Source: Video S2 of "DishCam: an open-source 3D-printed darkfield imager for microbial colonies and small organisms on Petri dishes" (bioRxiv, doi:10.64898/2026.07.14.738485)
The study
The authors built a low-cost imager, controlled by a Raspberry Pi, that photographs a whole Petri dish from above while an LED ring lights it from below at a shallow angle. Direct light misses the camera; structures on or in the agar that scatter light appear bright on a dark background. They try it on bacteria, Dictyostelium, Trypanosoma brucei and C. elegans.

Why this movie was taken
It is the test on an organism other than a microbial colony. C. elegans worms are on agar with a bacterial feeding lawn. There is one panel, a single dish seen from above, with no fluorescent marker; brightness reports scattered light. "N2 17.1" is handwritten on the dish; N2 is the usual name of the wild-type strain, but the paper does not state the strain. Frames are 2 s apart, for about 2 min (72 frames). No clock or scale bar; the related still figure gives a 30 mm dish, probably this one.

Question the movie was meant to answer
What can this darkfield device record of the worms and the lawn, and what, if anything, changes over the recording?

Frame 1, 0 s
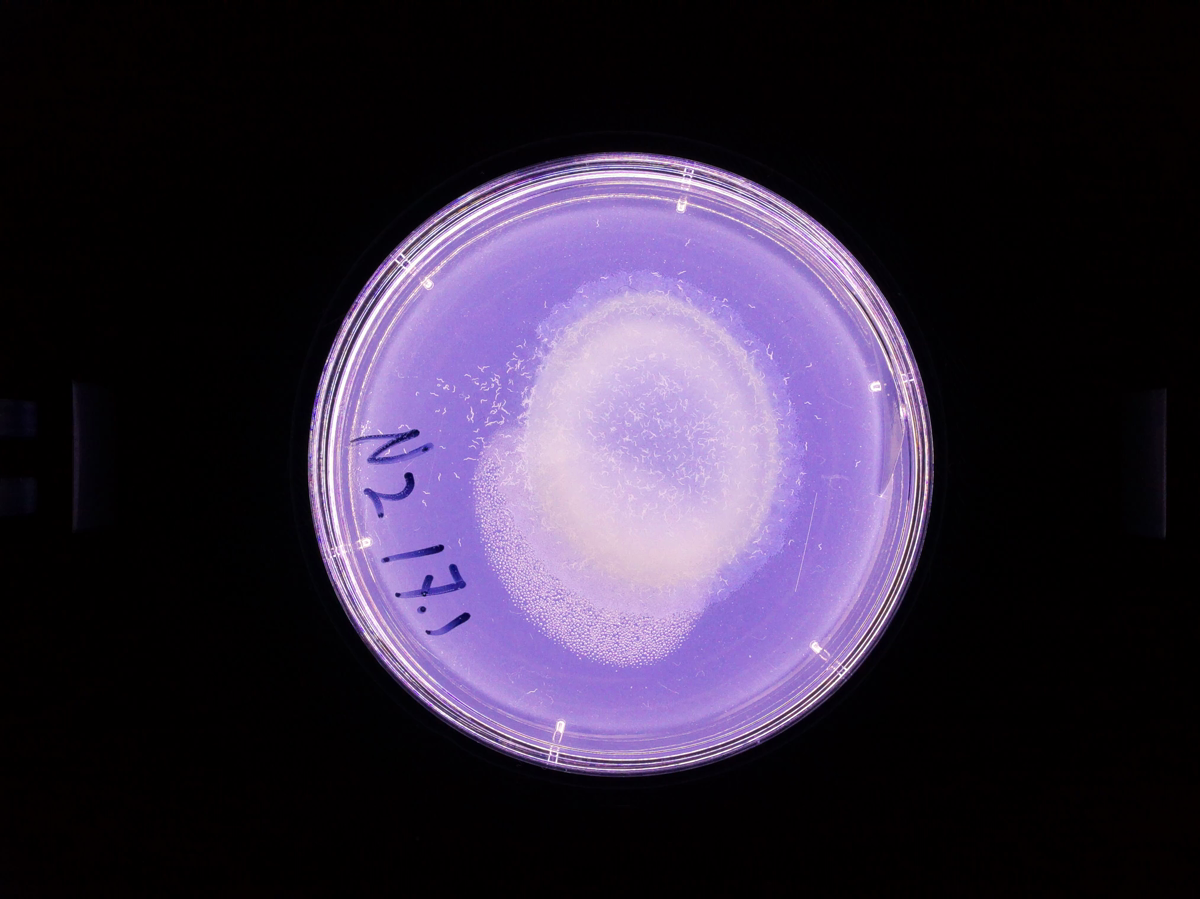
A population of C. elegans is living on and around a bacterial lawn, its food. In this species, body-wall muscles contract alternately on the dorsal and ventral sides, sending bends along the body that push the worm across the agar, while the pharynx pumps in bacteria. Well-fed worms usually slow down on food and mix dwelling with roaming; off food, they crawl faster and search. Worms and bacteria both scatter light, so the recording tests whether unlabelled animals can be followed against their own food, and whether the lawn changes within two minutes.

At the start, worms are plentiful in the thinner, weakly scattering lawn centre and along its margin, with a loose group on nearby agar and few farther out. Their curved bodies fit crawling postures, but one frame cannot show movement. Using the 30 mm dish as scale, many are roughly half a millimetre long, suggesting larvae rather than full-grown adults. The thin centre may reflect grazing or how the bacterial drop dried and grew. Worms look sparse in the dense band partly because bright bacteria reduce their contrast, so counts there are unreliable. The beaded patch beside the lawn is probably condensation, though bacterial texture cannot be excluded.

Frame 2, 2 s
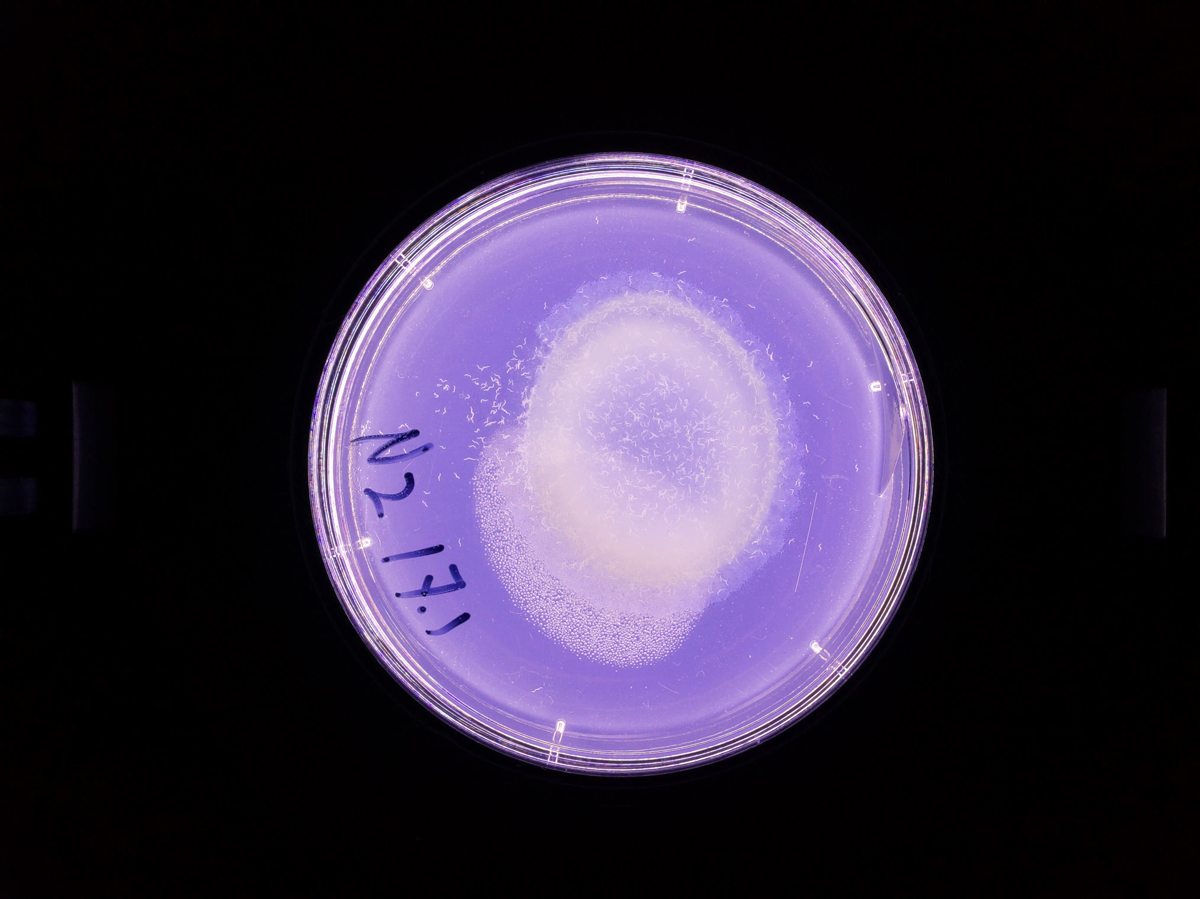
The worms are alive and crawling: within 2 s, several of the isolated animals on bare agar beside the lawn have changed their body bends and shifted slightly, while fixed marks on the dish stay put. The clearest cases, out toward the dish wall, have reshaped their curves and moved by nearly half a body length, roughly 0.2 mm on the assumed 30 mm scale. That fits ordinary crawling, in which bends travel along the body and grip the agar. Some neighbours barely moved, so they may be pausing or reversing. Head and tail cannot be told apart here, so forward and backward travel are indistinguishable.

Among the crowded worms in the thin lawn centre, many can be matched between the two frames, and these keep their places with only small changes of curve. That would fit slowing on food, but 2 s is far too short to show it. The lawn keeps its outline and thickness pattern; the slight tint shift spans the whole dish and is probably the camera, not bacterial growth or grazing.

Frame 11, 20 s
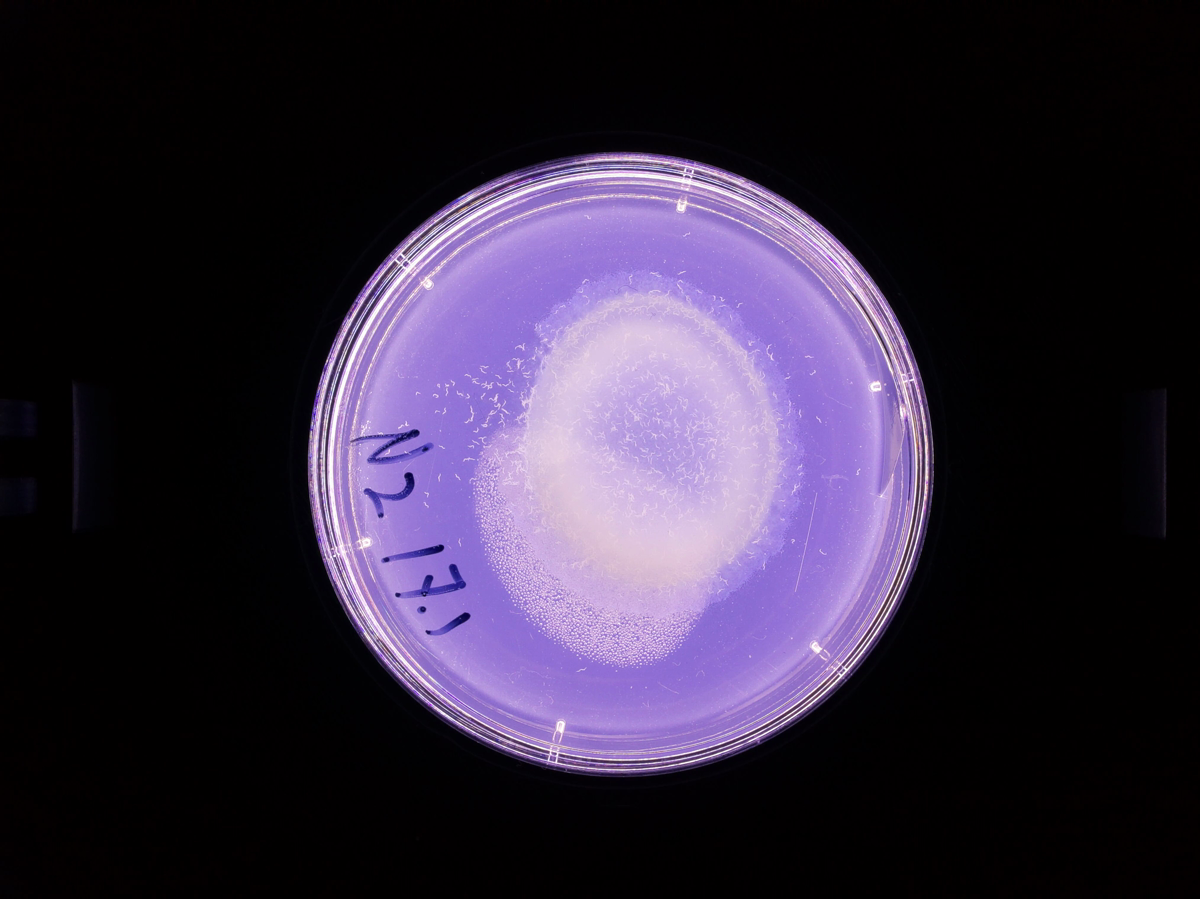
The worms keep crawling, and over 18 s repeated body bends have added up to real travel for some of them. Beyond the lawn's far margin, opposite the loose group, several isolated animals move one to two body lengths, about 0.5-1 mm on the assumed 30 mm scale. The fastest there leaves the scalloped fringe and heads outward over bare agar, covering about 1.4 mm in 14 s, or 0.1 mm/s. Another, near the dish wall, first crawls along the wall and then comes back along its path, so its small net shift hides a longer route. Such reversals are how a worm re-samples nearby agar before committing to a new direction.

The loose group beside the lawn reshuffles internally but neither disperses nor visibly drains into the food. Its members are probably turning and reversing locally, as worms do when searching near food, although thin bacteria there could also hold them. Worms also remain plentiful in the thin centre, where most that can be followed shift much less than the runners on bare agar. Crowding could hide fast animals there, so this is only a hint of slowing on food.

The lawn and the beaded patch hold their form, so any feeding removes too little to detect in this time.

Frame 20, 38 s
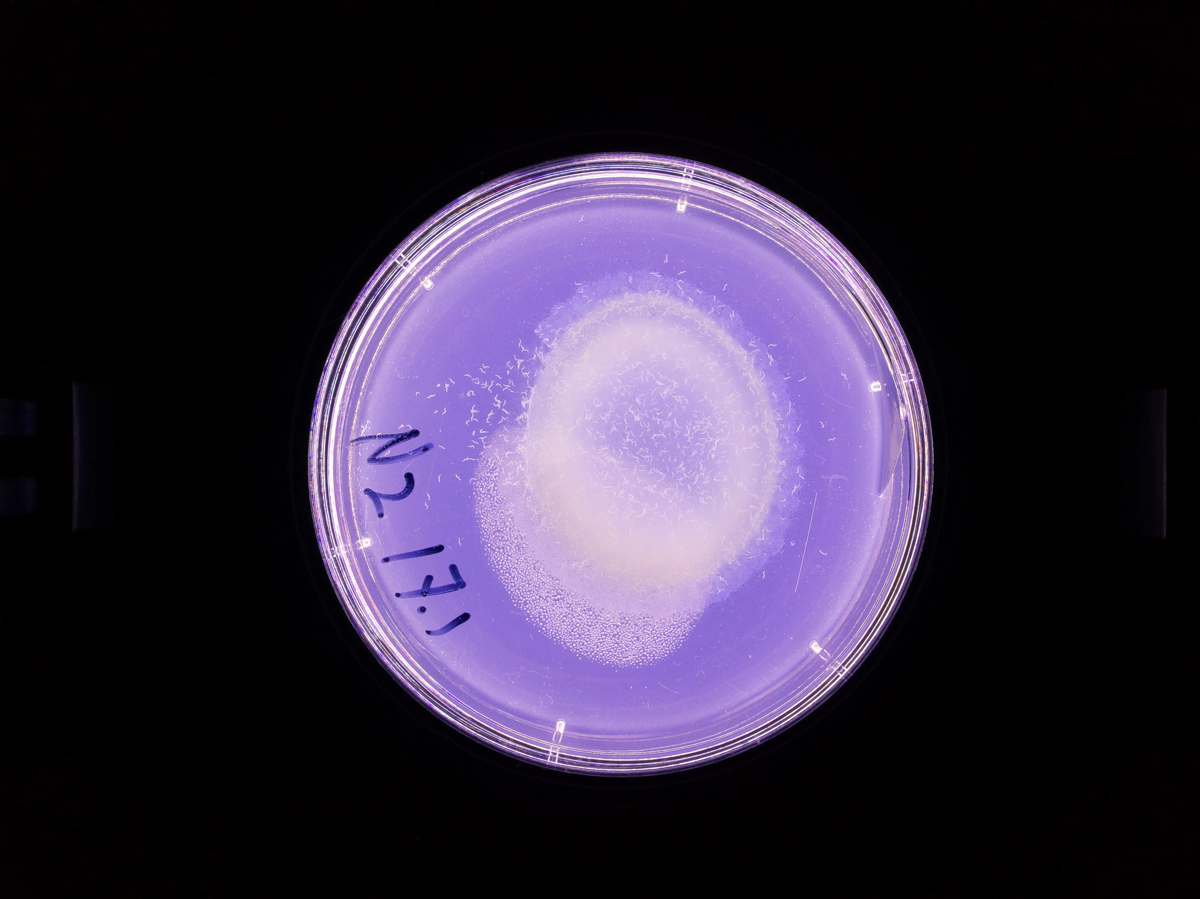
The worms go on crawling without a shared direction, and a few now make sustained runs over the open agar beyond the far margin. The animal that left the fringe continues outward for nearly 2 mm in 18 s on the assumed scale, about four body lengths at 0.1 mm/s. Over the same time the worm near the dish wall turns and crawls lawnward at a similar pace, and another isolated animal covers about 1.5 mm toward the fringe. Runs in opposite directions at once argue against a common cue steering the whole population. Between the label and the beaded patch, by contrast, sparse worms change posture but stay close to their earlier positions, which fits pausing or short forward-and-back movements.

The loose group still reshuffles within roughly the same bounds. Its persistence through 38 s argues against a rapid collective move toward the food, but local search and feeding on a bacterial film too thin to see both remain possible.

The thin, scalloped lawn fringe keeps its outline. Worms may have spread bacteria there earlier, but no such spreading, and no measurable grazing, occurs here.

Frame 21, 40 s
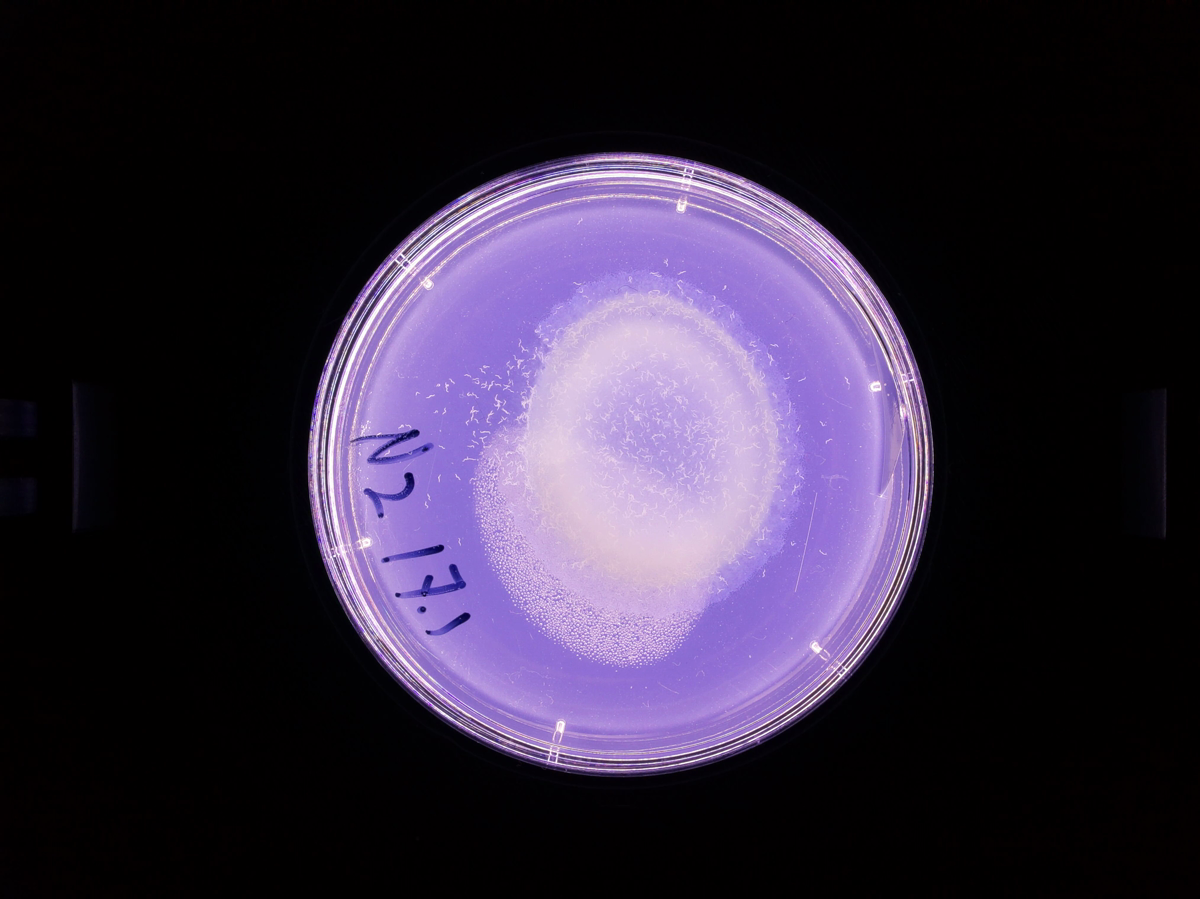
Most worms make only small postural adjustments over these 2 s, while the runners beyond the far margin keep moving. The outbound animal and the one returning from the dish wall each advance about half a body length, 0.2-0.25 mm on the assumed scale, so both keep a pace slightly above 0.1 mm/s without a visible pause. The few isolated animals between the label and the beaded patch keep almost the same places, with slight changes in curve. That continues the low net movement seen there earlier. A worm running at 0.1 mm/s would shift visibly even in one interval, so these animals are not running, although pausing, slow crawling and the start of a reversal cannot be separated.

In the loose group, some bodies change their bends without the group gaining or losing ground. Curved, worm-like bodies are also discernible where the beaded patch meets the lawn, so animals probably occupy that zone too, with bright bacteria and beads hiding many of them. The beads keep their rounded shapes and arrangement, which favours condensation but does not prove it. The lawn shows no detectable growth or grazing.

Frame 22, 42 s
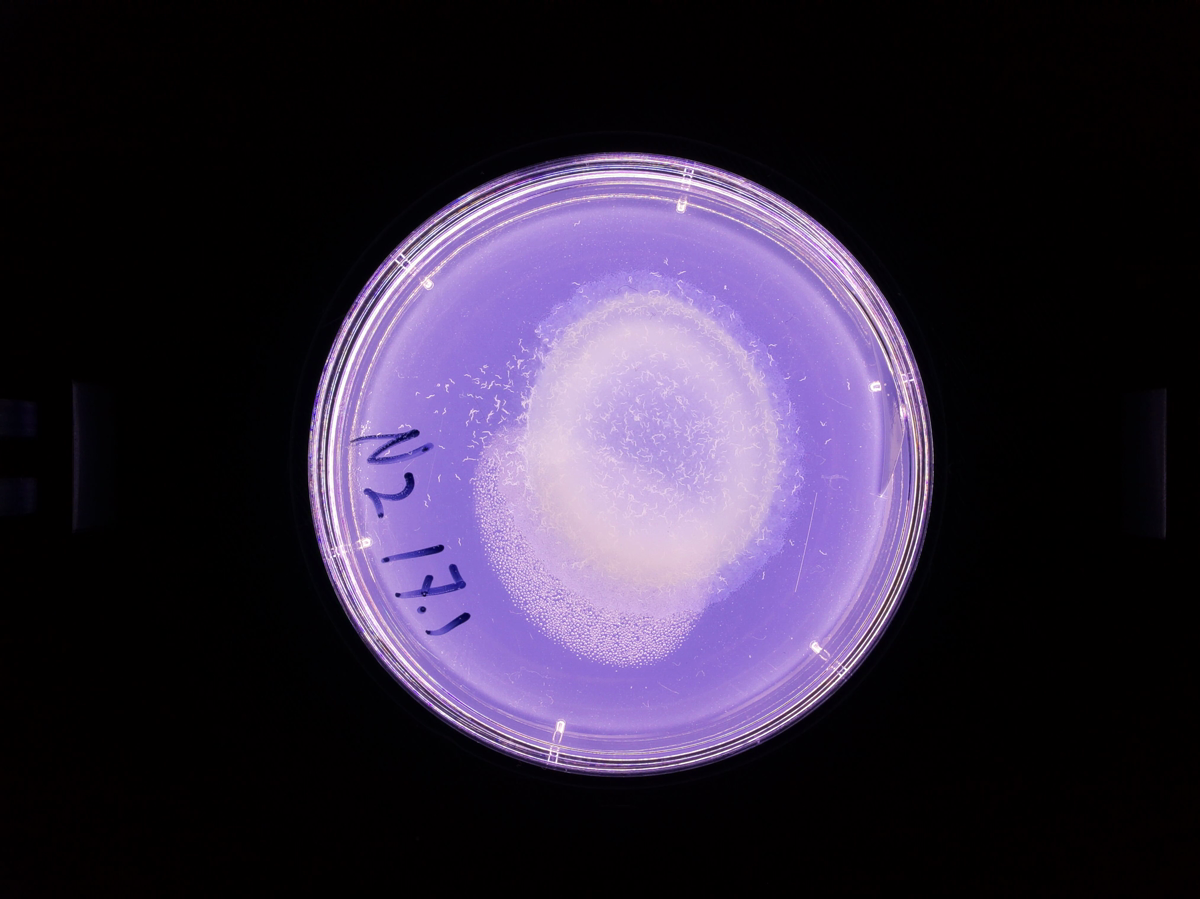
Most worms again make only small bends over these 2 s, but the outbound runner beyond the far margin has now come close to the dish wall, adding about half a body length at roughly 0.13 mm/s on the assumed scale. Its path bends along the wall rather than straight at it, the first sign of a change of course. The sparse animals between the label and the beaded patch keep nearly the same places, so their low net movement now spans two consecutive intervals. That fits pausing or very slow crawling better than steady roaming, which in other work on adult C. elegans off food typically covers 0.1-0.2 mm each second. The runner shows that animals of this size can reach that range, so small size alone does not explain the slow ones. In the loose group, a few bodies alter their curves but the animals stay in place as a group.

Fine, winding lines on the agar toward the dish wall do not change. They may be tracks left by earlier crawling, which would mean worms once explored farther out, but scratches or fibres could look similar. The lawn and beads show no biological change.

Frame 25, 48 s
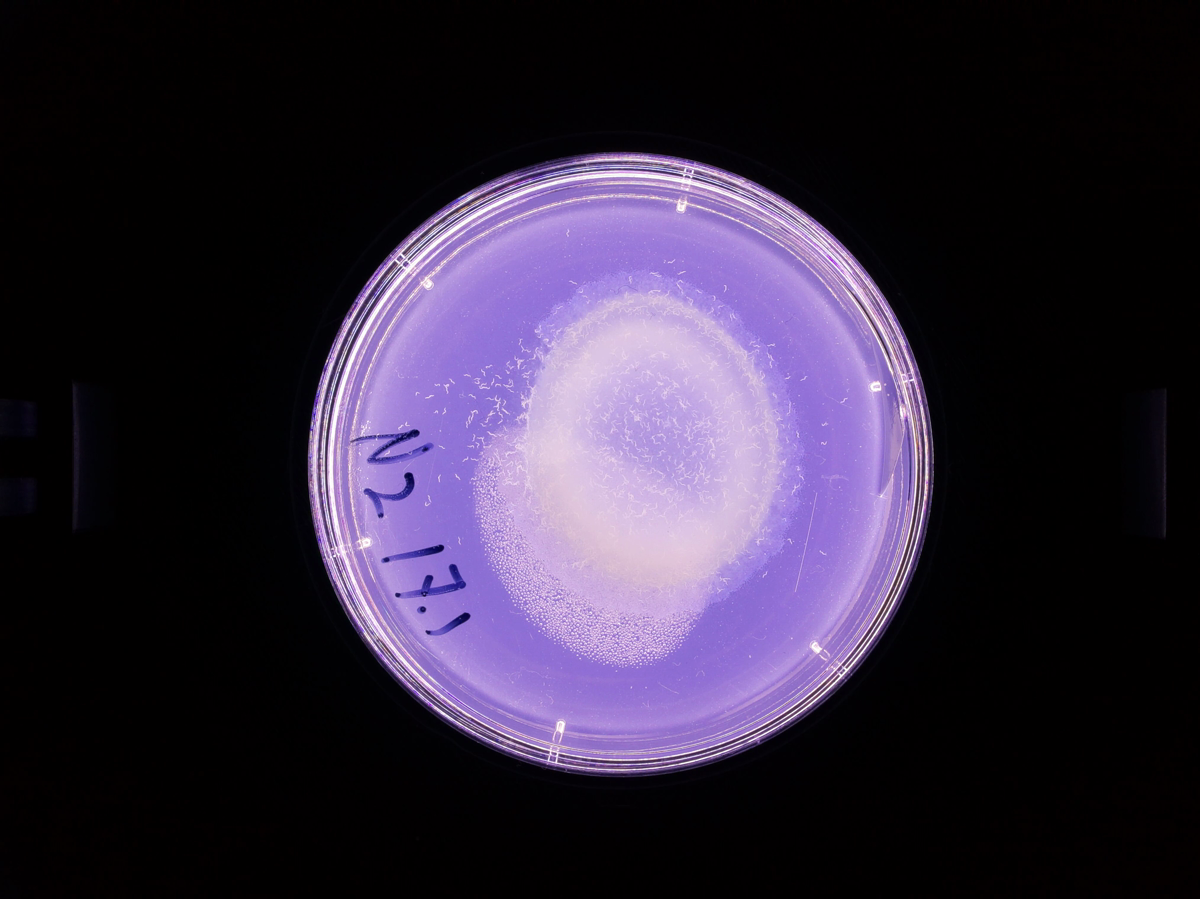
The worms differ in how far they travel: two crawl steadily on open agar while others bend almost in place. The runner that had reached the far dish wall curves round and now heads back inward, covering about 0.75 mm in 6 s on the assumed scale, or 0.13 mm/s. A second isolated worm, between the wall and another stretch of the scalloped fringe, covers about 0.65 mm at 0.1 mm/s, also inward. Bends travelling along the body drive both, and the first shows that a worm can change course through a broad curve without stopping. Two animals turning inward is too few to show attraction to the food.

The sparse worms between the label and the beaded patch still hardly travel. One of them, beside the "2", tightens into a hook without leaving its spot, so its body-wall muscles are active. This may be a deep turn or the start of a reorientation, and it makes simple immobility unlikely for that animal.

The loose group keeps its bounds while bodies rebend within it, and the lawn shows no detectable grazing or growth.

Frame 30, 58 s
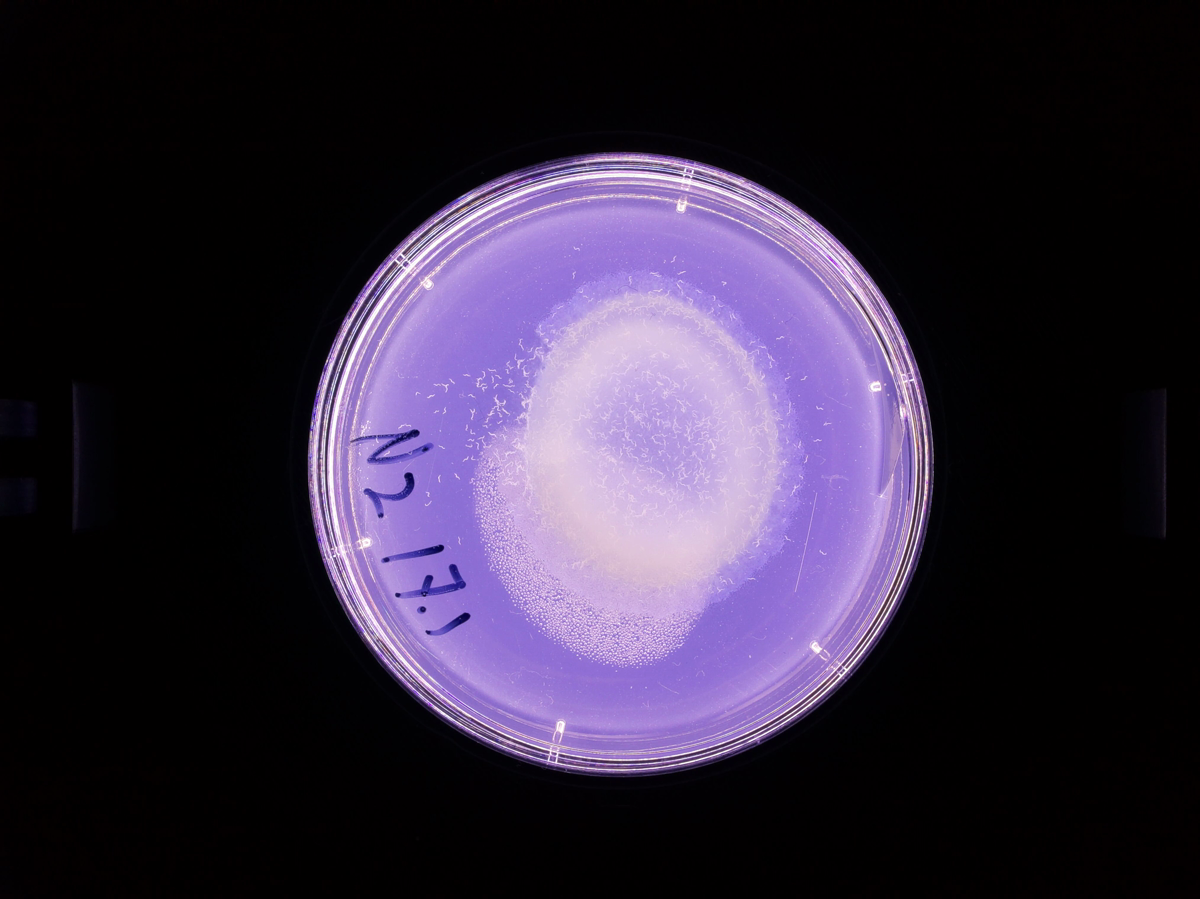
The worms keep crawling individually, and the two most mobile ones now head toward the food. The worm that turned back from the far dish wall crosses about 1.2 mm of open agar in 10 s on the assumed scale, 0.12 mm/s, and ends within about 1 mm of the scalloped fringe. The second runner comes about 0.9 mm closer along its own path, 0.09 mm/s. Smell or oxygen cues from bacteria could steer such returns, but undirected search would also produce them. A third worm, which came back from the wall earlier, has slowed as it nears the fringe; contact with thin bacteria or a reorientation could do this.

The sparse worms beside the "2" still change posture with little net travel, so local dwelling or short back-and-forth movements remain likely there. In the loose group, several neighbours come together from about 50 s and lie crossed in a star-like knot by 58 s, but the group neither disperses nor drains into the lawn. The lawn shows no detectable grazing or growth.

